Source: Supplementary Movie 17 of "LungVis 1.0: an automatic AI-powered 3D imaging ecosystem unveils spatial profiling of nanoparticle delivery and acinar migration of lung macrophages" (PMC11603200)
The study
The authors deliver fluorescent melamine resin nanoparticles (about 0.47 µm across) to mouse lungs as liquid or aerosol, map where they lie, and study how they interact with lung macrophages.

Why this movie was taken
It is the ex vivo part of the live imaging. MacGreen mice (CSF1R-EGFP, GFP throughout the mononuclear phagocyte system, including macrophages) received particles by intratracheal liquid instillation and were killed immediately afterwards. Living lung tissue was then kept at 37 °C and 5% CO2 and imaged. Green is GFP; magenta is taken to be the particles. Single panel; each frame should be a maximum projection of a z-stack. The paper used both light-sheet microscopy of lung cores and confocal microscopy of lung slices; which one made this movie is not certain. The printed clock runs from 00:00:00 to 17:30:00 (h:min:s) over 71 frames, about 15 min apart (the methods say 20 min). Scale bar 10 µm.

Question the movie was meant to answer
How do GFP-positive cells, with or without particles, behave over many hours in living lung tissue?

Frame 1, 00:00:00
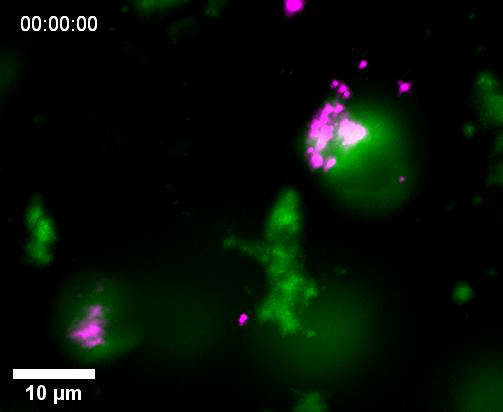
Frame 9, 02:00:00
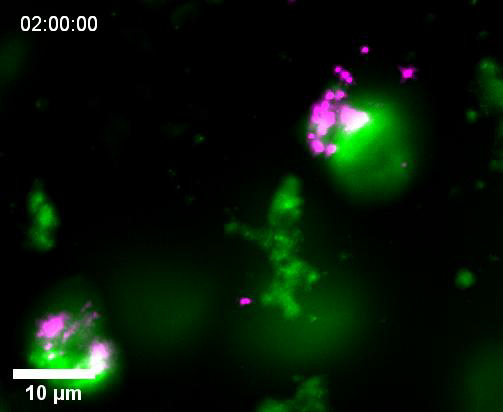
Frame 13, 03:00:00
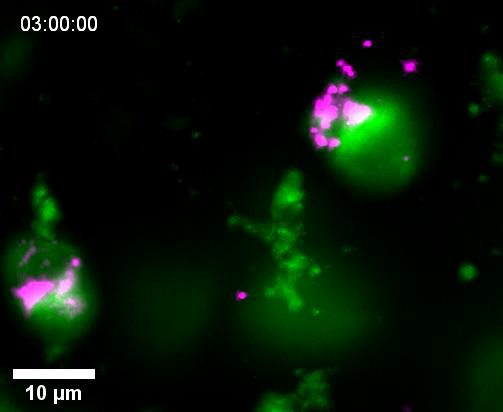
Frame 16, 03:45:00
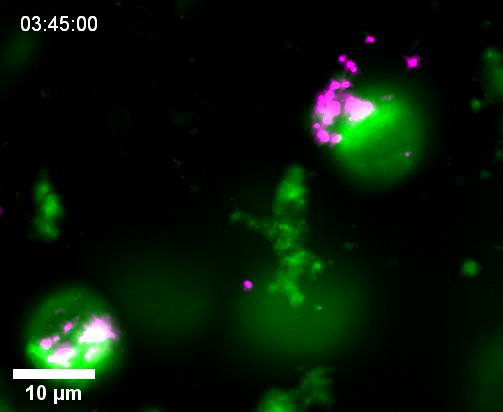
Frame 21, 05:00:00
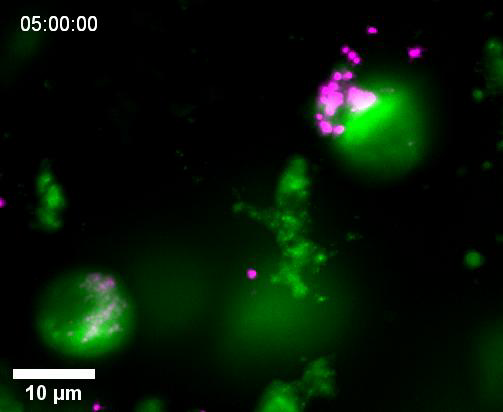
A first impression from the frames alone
Cytoplasm appears to slide over a fixed particle, stay for hours, then withdraw without taking it. Seen: the lowest crescent spot nearest the strip has little GFP overlap at 00:00 and is overlapped by GFP from about 00:30 to about 08:30. From about 09:00 it is again almost free of GFP. Its spacing to the other crescent spots hardly changes. Over the same period the bright strip turns and widens away from the crescent. Known: macrophages can touch particles without engulfing them, and sessile alveolar macrophages exist. Inference: the spot is held by the tissue or lies on the cell surface, and the cell covered and uncovered it, which would be prolonged contact without uptake. If so, counting overlap as uptake at one time point would overestimate it. A cell moving in depth over or under the particle would look the same in a projection.

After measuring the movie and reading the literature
Blurred cell edge draws back from still particles
In living lung tissue, the blurred edge of one stationary macrophage (1 of 1 examined) drew back by roughly half to one micrometre beside a fixed particle spot at about nine hours, but the supposed earlier step of sliding over the particle is not supported and the movie cannot show whether the two ever touched.

The first reader saw a stationary, particle-loaded macrophage slide over the lowest spot of a particle crescent, stay about eight hours, then withdraw and leave it. This is one cell, one spot and one lasting withdrawal. The tests that contact without uptake needs, namely z-sections, a membrane marker and an outside-particle label, cannot be run on a maximum projection.

What failed. The first-hour rise in green is 1.5-fold at the spot, but the cell's body, away from the particles, rises 1.5- to 1.65-fold, and the half-maximum edge does not advance. The cell became brighter or came nearer to focus; some local extension cannot be excluded. The stay is not steady: in 11 of 33 frames the signal is at or near its starting level. A drop at two hours is as large as the one at nine, and the edge had been drifting back throughout. The edge is about 2-3 µm wide through blur, more than the movement, and the strip is clipped for most of the movie.

What held. The spot keeps its place in the crescent to about 0.2 µm and in the tissue to under 0.5 µm. Green at the spot falls from 143 to 74 between 08:45 and 09:30 and never recovers, whereas it did after the earlier drop. Particle-free pixels beside it do the same; the body and neighbouring spot lose only 7-11% and the upper strip end gains, so bleaching is not the cause. The cell's left outline, 1.2-3.4 µm below the spot, moves inward in 4 of 4 usable rows, by 0.3-1.3 µm, while a still branched cell moves under 0.15 µm in its two measurable rows.

The simplest reading is that the lower part of the cell narrows and its cytoplasm shifts, with no special role for the particle. A tilt in depth remains possible, because the edge at the spot row blurs further during the step.

The paper does not discuss this cell. Fig. 6f shows it unmarked, the text follows other cells, and Fig. 5 and Supplementary Fig. 14a do not show it. No other supplied movie can test it.

The general ideas are known: macrophages touch attached targets and retract (PMC3791455), and bound is not internalised (PMC2527561). I score it low. A small real retraction remains; the particle-contact story is mostly blur, clipping and cell-wide brightening. The original z-stack around frames 35-39 would decide it.

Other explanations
1. The cell covered a surface-bound particle, held contact ~8 h, then let go. Needs z-sections, a membrane marker and an outside-particle label: none can be run here. FOR: fixed spot, real retraction, possible local extension. AGAINST: no edge advance at 00:30, overlap back at starting level in 11 of 33 frames, gradual edge drift. ~8%.

2. The cell or its lower part moved or tilted in depth. FOR: cell blurred while particles are sharp; maximum projection; edge broadens at the spot row during the step. AGAINST: edge width unchanged in lower rows (1.85 to 1.72 µm), GFP gains at the upper strip end, spot size unchanged. ~18% for the 9 h step; a likely contributor to the first-hour rise.

3. Bleaching, registration, colour bleed or compression alone. AGAINST: survives three references, appears in particle-free pixels, reference outline still in its 2 measurable rows; an isolated particle has GFP of only 5-9. ~4%.

4. The spot was inside a dim GFP-positive or an unlabelled cell throughout. Dim green surrounds the crescent. Not excluded, compatible with the best explanation, and would also remove the 'no uptake' reading.

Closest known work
Nearest: PMC3791455 (opened at passages): cultured macrophages touch surface-bound E. coli; some contacts break within 4 min, lamellipodia retract, and a filopodium contact alone can fail to move a firmly attached bacterium. Same: contact and retraction without uptake. Differs: bacteria, culture, minutes, contact resolved. Left as new here would be hours-long contact in lung tissue, which this movie does not show.

PMC2527561 (opened at passages): bound and internalised beads separated with an outside label in human alveolar-macrophage-like cells. Same: overlap is not uptake. Differs: fixed endpoint, culture. PMC2703801 (not opened; search opening only) uses the same approach.

PMC12594175 (opened at passages): lung intravital imaging, patrolling macrophages, particle colocalisation used for uptake, MacGreen slices. Differs: 90 min; no withdrawal from a particle in the passages read.

PMC7661932 (opened at passages): ex vivo mouse lung imaging of nanoparticles and GFP+ monocytes/macrophages for about 4 h. Differs: intravenous particles, uptake reported.

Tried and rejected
Rejected for the 9 h step: bleaching (branched cell fades slowly), stage jump (steps 1.1-1.6 px in f36-39, ordinary), colour bleed (particle-free ring follows). Refocus is not fully rejected: spot size is unchanged, but reference sharpness rises 2.38 to 3.08 over f36-39 and edge width at the spot row grows. Rapid tip changes did not follow sharpness or stage steps (r = -0.20, 0.18) but did follow edge position (r = -0.66). First-hour 'sliding' rejected because the whole cell brightens. In the first version I gave the 9 h drop as the single largest without saying that the frame 9 drop is equal in size; what sets the 9 h one apart is that it lasts.

